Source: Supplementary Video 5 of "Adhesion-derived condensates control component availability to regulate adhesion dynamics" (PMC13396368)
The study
The authors study tensin 1 (TNS1), an adaptor protein that links integrins at cell-matrix adhesions to the actin cytoskeleton. They express GFP-tagged TNS1 in cultured human U2OS osteosarcoma cells and examine the round GFP-TNS1 bodies, which they call condensates, that appear in these cells.

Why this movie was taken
It is the representative time-lapse of a fluorescence recovery after photobleaching (FRAP) experiment. Green is GFP-TNS1, the only marker shown; expression is doxycycline-inducible. One condensate per cell is bleached with a 1 ms laser burst through all z planes; the others in view are not targeted. Spinning disk confocal; each time point is a stack of 9 planes, 0.27 µm apart (the analysis used maximum projections; the movie is probably one too, but this is not stated). Single panel, one frame per second, 110 frames, with a printed clock from -9 s (before bleaching) to 100 s. Scale bar 5 µm.

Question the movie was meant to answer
What happens over time to the GFP signal of the bleached body, compared with the unbleached ones around it?

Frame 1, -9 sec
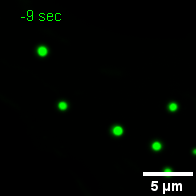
In this U2OS cell, GFP-TNS1 is concentrated in about seven separate, round bodies, each 0.8 to 1 µm across where fully in view, while the cytoplasm between them is nearly dark at this display setting. TNS1 normally works at cell-matrix adhesions, where it binds integrin tails and actin and helps couple the matrix to the cytoskeleton. Several very faint streaks, at the cell edge and between the bodies, have the elongated form of such adhesions, but they reach only 1 to 2% of the display maximum. Most of the visible protein is therefore in the bodies, above an even fainter diffuse cytoplasmic signal that marks out the cell.

The round outlines fit a condensate whose surface tension minimises its area, with weak multivalent contacts probably holding the TNS1 molecules together. Shape alone cannot prove this, since a solid aggregate or a TNS1-coated vesicle could also look round at this resolution, and doxycycline-driven expression may favour assembly. In a companion movie from this study, similar bodies fuse and become round again over one to three minutes, as a viscous liquid would.

The bleach will test exchange by destroying the GFP in one body without removing its TNS1. Signal should then return mainly if unbleached TNS1 enters, from the dilute pool or by fusion, as bleached molecules leave. A body that stays dark would hold its TNS1 tightly.

For now, nothing has been bleached, and all the bodies are bright. Their centres are saturated, so modest differences in TNS1 content would be hidden there.

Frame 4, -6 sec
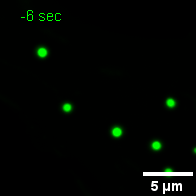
The TNS1 bodies are moving independently through the cytoplasm, so they do not appear rigidly anchored to the matrix as mature adhesions would be. In three seconds two smaller bodies each shift by almost half a micrometre in different directions, while another stays nearly in place and the two largest move about 0.15 µm. Stage drift would carry all of them together, and the faint streak, possibly an adhesion, holds its position.

Thermal diffusion in crowded cytoplasm, together with jostling by motor-driven activity in the cytoskeleton, could produce such steps. Directed transport remains possible, since three seconds is too short to separate it from a random walk. The unequal mobility may reflect local obstacles or transient tethers.

The bodies stay round and separate, with no fusion and no clear loss of GFP-TNS1 signal. This is a steady baseline, but after the bleach the signal must be followed with the moving body.

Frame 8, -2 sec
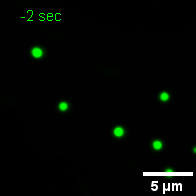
The TNS1 bodies move in bursts, which unbiased thermal diffusion alone explains poorly. The uppermost body, one of the two largest, stays within about 0.1 µm for three seconds, then jumps roughly 0.5 µm in the last one. Its smaller neighbour also makes most of its 0.4 µm move then, in a similar direction, while two other bodies each end less than 0.2 µm from where they started. Size therefore does not set mobility. A released tether, motor pulling or local cytoskeletal flow could each produce such stop-and-go motion, but no filaments are labelled to tell them apart.

The body farthest from these two travels about 0.9 µm along a fairly consistent path, making directed movement more plausible for it. It briefly appears stretched with a faint lobe along that path, then is round a second later; movement during the z-stack probably explains this better than deformation or fission.

All the bodies keep their GFP-TNS1 signal, so the baseline holds before bleaching.

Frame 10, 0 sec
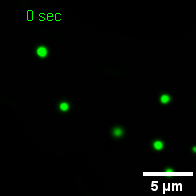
The laser has destroyed much of the GFP fluorescence in one TNS1 body, the large one in the middle of the group. It dims abruptly between -1 and 0 s, while its neighbours stay bright, so they are useful controls for fading caused by imaging. The body keeps its round outline and shifts only about 0.1 µm, so lost fluorescence explains the change better than dissolution or escape from view.

The 0 s image is probably not the full depth of the bleach. The centre has fallen from saturation to about two thirds of the display maximum, yet the faint outer glow is only slightly reduced. A stack that straddles the pulse would look like this, because some planes were recorded before it and survive in a projection. Surviving GFP could add to the remaining signal. It is brightest at the centre, with no bright rim to suggest fresh TNS1 gathering at the surface.

The faint cytoplasmic signal around the body also starts to drop, a hint that the pulse reaches dilute GFP-TNS1 as well. The uppermost body meanwhile moves back about 0.5 µm, undoing its earlier jump, and mostly before the bleach, so the laser did not trigger that movement.

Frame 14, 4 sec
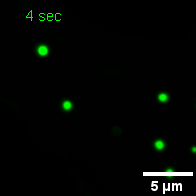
The dilute TNS1 around the bleached body refills within a few seconds, and the body itself is beginning to regain fluorescent protein. At 1 s the faint cytoplasmic signal is lowest in a patch reaching several micrometres around the body, so the pulse also bleached dilute GFP-TNS1. This patch largely fills by 3 to 4 s, as expected if dilute TNS1 diffuses freely through the cytoplasm.

The body is essentially dark at 1 s, the true minimum. A faint outline appears at 2 s and strengthens slightly into a weak ring about 1 µm across by 4 s. The body therefore kept its size and place while its GFP was dark, so it was not dissolved. Its edge is brighter than its centre by about a fifth at 2 s and by only about 5% at 4 s. Unbleached TNS1 is probably binding at the edge before mixing inward. Uneven bleaching that spared the rim explains this less well, since no clear rim is evident at 1 s; a TNS1 coat on a vesicle could also refill as a ring.

Recovery is still only about 5% of the display maximum. The neighbours stay bright, though saturation would hide any small loss of TNS1 from their centres.

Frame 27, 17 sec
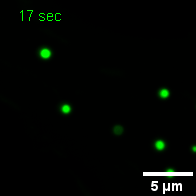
The bleached TNS1 body is steadily taking in fluorescent TNS1, and the new molecules now reach its interior. The faint ring seen at 4 s fills in over the following seconds, becoming a nearly even disc by 17 s. A TNS1 coat on a vesicle should have kept its dimmer centre as it brightened, so this filling favours a body that holds TNS1 throughout, with molecules that can move inside it. Blur and projection soften that argument. Reversible recovery of the bleached GFP itself is also less likely, because it should have brightened the whole body at once.

The body reaches roughly a fifth of the display maximum, with no plateau yet. Its neighbours stay micrometres away and never touch it, so fusion does not supply the signal; the dilute pool probably does. Inward mixing takes several seconds across about half a micrometre, suggesting a viscous or sticky interior, while the scarce dilute TNS1 may limit entry. The body keeps its size, consistent with bleached molecules leaving as others arrive.

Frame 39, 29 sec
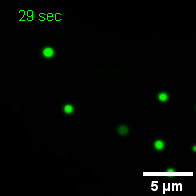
The bleached TNS1 body keeps gaining fluorescent protein, from roughly a fifth of the display maximum to just under a third, with no plateau yet. The gain is fairly steady within these twelve seconds but about a quarter slower than between 4 and 17 s. Net recovery must slow as the body fills, because more of the molecules leaving are themselves fluorescent.

The new TNS1 stays spread through the body, now slightly brightest at the centre as a blurred, filled sphere should be, and the early ring does not return. Molecules inside therefore seem to redistribute at least as fast as new ones arrive, so entry, rather than internal mixing, now probably sets the pace. Sparse dilute TNS1 or slow passage through the surface could each limit it; both are recognised limits on condensate exchange (PMC11424094).

The body stays about 1 µm across, as expected if bleached TNS1 leaves while unbleached TNS1 enters. It remains nearly still until 28 s, then moves about 0.5 µm in one second while its neighbours move less. Bleaching has not abolished its stop-and-go motion, and it touches no other body, so recovery still does not depend on fusion.

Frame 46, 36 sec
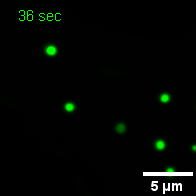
The bleached body keeps exchanging TNS1, and its net gain continues to slow. The signal climbs from just under a third to somewhat above a third of the display maximum in seven seconds, a pace about a quarter lower than in the previous interval. The body is still well below half its original signal after 36 s, so most of its TNS1 has either not yet exchanged or is held too tightly to do so; only the later plateau can separate slow exchange from an immobile fraction.

Even complete exchange would probably not restore all the signal, because the bleached molecules are still in the cell and dilute the fluorescent supply. The neighbours show no obvious loss by eye, though saturation could hide a small one.

The body remains round, evenly filled and about 1 µm across. It moves about 0.3 µm in the first second, giving back much of the jump it had just made, then nearly stops, while the uppermost body drifts about as far over the whole interval. Such a quick partial return fits an elastic tether or local jostling. No bodies touch, so entry from the dilute pool remains the likeliest source.

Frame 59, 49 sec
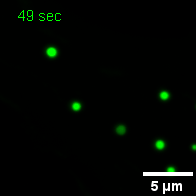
The bleached body is still exchanging TNS1, and its net gain slows further. Its signal rises from somewhat above a third to just over two fifths of the display maximum in 13 s, at about half the pace seen from 17 to 29 s. Slowing is expected even if molecules enter at a constant rate, because more of those leaving are now fluorescent. A tightly held fraction of TNS1 would also limit recovery, and there is still no plateau to separate the two.

The body stays round, evenly filled and about 1 µm across, and shifts less than 0.2 µm, so the gain reflects exchange rather than growth.

Its neighbour below the uppermost body hardly travels until 45 s, then moves about 0.8 µm in four seconds. It looks lobed at 38 and 47 s but round two seconds later each time; at 47 s the lobe trails its path, supporting movement during the z-stack over fission. It remains about 5 µm away, so it cannot supply TNS1 by contact.

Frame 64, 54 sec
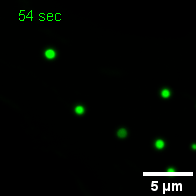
The bleached body shows no clear net gain of GFP-TNS1 over these five seconds, holding at nearly half of the display maximum. At the slowed pace of the previous interval, the expected gain would be only a few percent of that maximum, small enough to be lost in frame-to-frame variation, so this pause does not establish a plateau. TNS1 may still be entering and leaving, since exchange of fluorescent for fluorescent molecules changes nothing visible. The body stays evenly filled, round and about 1 µm across.

Its movement now looks less directed: it shifts about 0.4 µm sideways by 51 to 52 s, then retraces most of that while drifting steadily about 0.3 µm at right angles. Such reversal fits random jostling or an elastic tether better than sustained motor transport. The neighbour below the uppermost body moves about 0.5 µm in uneven steps, while the one nearest the bleached body barely moves, so stage drift is not responsible. None touch.

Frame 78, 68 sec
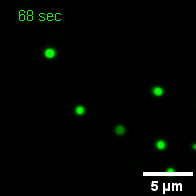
The bleached body is still taking in fluorescent TNS1, but only slowly: its signal edges up from nearly half to about half of the display maximum in 14 s. That small rise fits the earlier pause being slow exchange rather than a plateau. The further slowing is what a replacement process approaching its limit should do, but a tightly held TNS1 fraction or a partly bleached, depleted supply could set that limit short of full recovery. The body stays round, evenly filled and about 1 µm across, and drifts about 0.35 µm, mostly between 56 and 63 s.

The neighbour below the uppermost body jumps about 0.5 µm by 66 s and is almost back by 68 s, which favours local jostling or an elastic tether over sustained motor transport. Another neighbour wanders back and forth, then travels about 0.75 µm after 63 s, mostly in the last two seconds. It remains over 5 µm from the bleached body, so no contact supplies the recovery.

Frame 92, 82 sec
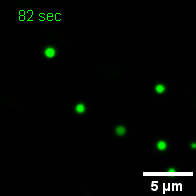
The bleached body is still exchanging TNS1 for fluorescent molecules, and its net gain is small but real: its signal creeps from about half to just above half of the display maximum in 14 s, a rise of about 7% that exceeds the frame-to-frame variation. Recovery is therefore still approaching its limit rather than stopped. Imaging loss is unlikely to explain much of the slowing, because the unsaturated edges of most neighbours are within about 5% of their starting brightness. The body remains round, evenly filled and about 1 µm across, so the added fluorescence has not come with visible growth.

It shifts about 0.25 µm around 71 s, looking briefly stretched, probably from movement during the z-stack, and ends within 0.1 µm of where it started. The neighbour that had just travelled 0.75 µm now moves by reversals: it advances about 0.4 µm between 77 and 80 s, then gives back over half by 82 s. That weakens the case for sustained motor transport and favours jostling or an elastic tether. None of the bodies touch, so the dilute pool remains the likeliest source.

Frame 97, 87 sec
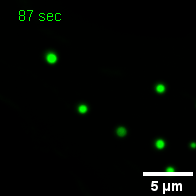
The bleached body shows no clear net gain of GFP-TNS1 in these five seconds, staying just above half of the display maximum. At the slow pace of the preceding interval only about 1% of that maximum would be added, so the pause cannot distinguish a plateau from continuing slow exchange. If it is a plateau, the missing signal could be tightly held bleached TNS1, bleached molecules in the shared pool, or both. The body remains round, evenly filled and about 1 µm across, and drifts only about 0.15 µm.

The bodies still move independently. The uppermost one creeps for four seconds, then shifts about 0.3 µm in the last, leaving a faint halo on its trailing side that probably reflects movement during the z-stack. The neighbour that had been reversing goes out about 0.3 µm by 84 s and returns almost to its start by 87 s, again fitting confined jostling or an elastic tether better than sustained transport. None touch.

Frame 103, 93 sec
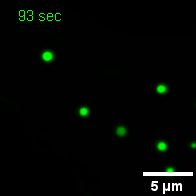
The bleached TNS1 body gains at most a little more GFP-TNS1, about 2% of its present signal, and stays just above half of the display maximum. Net recovery is thus levelling off below the original signal but has probably not quite stopped. Individual TNS1 molecules may still be exchanging, because a balanced swap would be invisible. The body stays round, evenly filled and about 1 µm across, and moves less than 0.1 µm, so leaving the imaged volume is unlikely to be hiding a gain.

The uppermost body moves about 0.45 µm, in two short runs separated by a pause from 89 to 91 s. The first run takes back more than half of its last jump, and the second carries it sideways, which fits jostling within a confined region or a loose tether better than one-way transport. The two smaller neighbours closest to the bleached body each shift about 0.3 µm in a roughly opposite direction, which rules out common drift. No bodies touch.

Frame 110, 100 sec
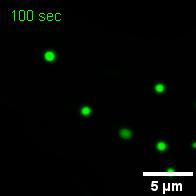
The bleached body ends the movie as a partly renewed TNS1 body: its signal shows no clear net gain in these last seconds, staying just above half of the display maximum. Its rise since the bleach follows a single slowing curve, with half of the final gain reached by about 25 s, so a substantial share of its TNS1 exchanges within tens of seconds. Saturation exaggerates the recovered fraction only modestly: the body's unsaturated edge has regained nearly half of its pre-bleach brightness. Bleached TNS1 held tightly and bleached molecules diluting the shared pool could each account for the shortfall; imaging loss is probably minor, since the edges of most neighbours dim by less than about 7%.

The body moves only about 0.1 µm until 99 s, then jumps roughly 0.35 µm and looks stretched along that path, which probably reflects movement during the z-stack rather than deformation. The uppermost body shows a distinct lobe at 96 s, but is single and round a second later at a position on the lobe's side, so it moved during the stack rather than dividing.

Throughout, the unbleached bodies stay bright and never touch the bleached one, so its new TNS1 most likely came through the dilute pool rather than by fusion. The closest neighbour's edge fades gradually by about a tenth, perhaps because it trades fluorescent TNS1 for bleached molecules from the pool, though a shift in depth could do the same.

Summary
TNS1 normally links integrins to actin, but in this U2OS cell most visible GFP-TNS1 sits in about seven separate, round bodies, with only very faint adhesion-like streaks and a dilute cytoplasmic signal besides. Bleaching destroys the fluorescence of one large body at about 0 s without dissolving it, and also dims the dilute TNS1 for several micrometres around it. That dilute signal largely refills by 3 to 4 s, so the dilute pool is mobile. The body is nearly dark at 1 s, and its outline reappears at its original size and place. Fluorescent TNS1 shows first as a weak rim (2 to 4 s), then fills the interior by 17 s. The signal reaches just under a third of the display maximum by 29 s and about half by 68 s, then creeps up more and more slowly until the end. Because the body stays about 1 µm across, incoming TNS1 probably replaces bleached molecules that leave. The neighbours stay bright, move independently and never touch the bleached body, so the dilute pool is the likeliest source. The bodies therefore appear to be persistent structures whose molecules turn over within tens of seconds, as expected of a condensate. Droplets of another adhesion protein, p130Cas, recover with half-times of about 9 to 26 s (PMC12201949). Recovery of a whole body cannot by itself prove phase separation (PMC9758202), but similar TNS1 bodies in companion movies from this study fuse, round up and divide.

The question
The bleached body regains GFP-TNS1 signal gradually and incompletely, while the unbleached bodies remain bright. The frames at -9, 4, 36, 82 and 100 s show this: bright, a weak ring, a filled disc somewhat above a third of the display maximum, then just above half at 82 s and slightly higher at 100 s. The recovery fits a single slowing curve with a half-time of roughly 20 to 26 s, close to its limit by the end. The saturated centre overstates recovery somewhat; judged from the body's unsaturated edge, nearly half of the original signal has returned. Most neighbours' edges dim by less than about 7%, so imaging loss is small, but the closest fades by about a tenth. One body cannot separate tightly held TNS1 from a partly bleached supply.

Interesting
First, recovery starts at the rim, while the dilute TNS1 outside is refilling within seconds. TNS1 may bind at the surface before mixing inward, suggesting a viscous or sticky interior, yet mixing takes only about 10 s, less than the whole recovery. Entry, through a sparse pool or a resistant surface, may therefore set the pace later. I am fairly confident in the ring, which is weak but present in successive frames, and less so in its cause. Bleaching half of a large body, imaged in single planes, would measure internal mixing directly.

Second, the bodies move independently in bursts, often reversing. Elastic tethers or cytoskeletal jostling could explain this. I am confident of the movement but not the mechanism. Tracking with labelled actin and microtubules, before and after depolymerising each, would test it.

Third, a barely visible dilute pool resupplies nearly half of a body's signal. A cell's large volume could hold enough sparse TNS1, and other bodies may release it; the slow fading of the closest neighbour hints at such sharing, though a change in depth could mimic it. I am fairly confident in the route, but not in the reservoir. Unsaturated imaging, with continuous bleaching of the cytoplasm, would show whether neighbouring bodies lose TNS1.

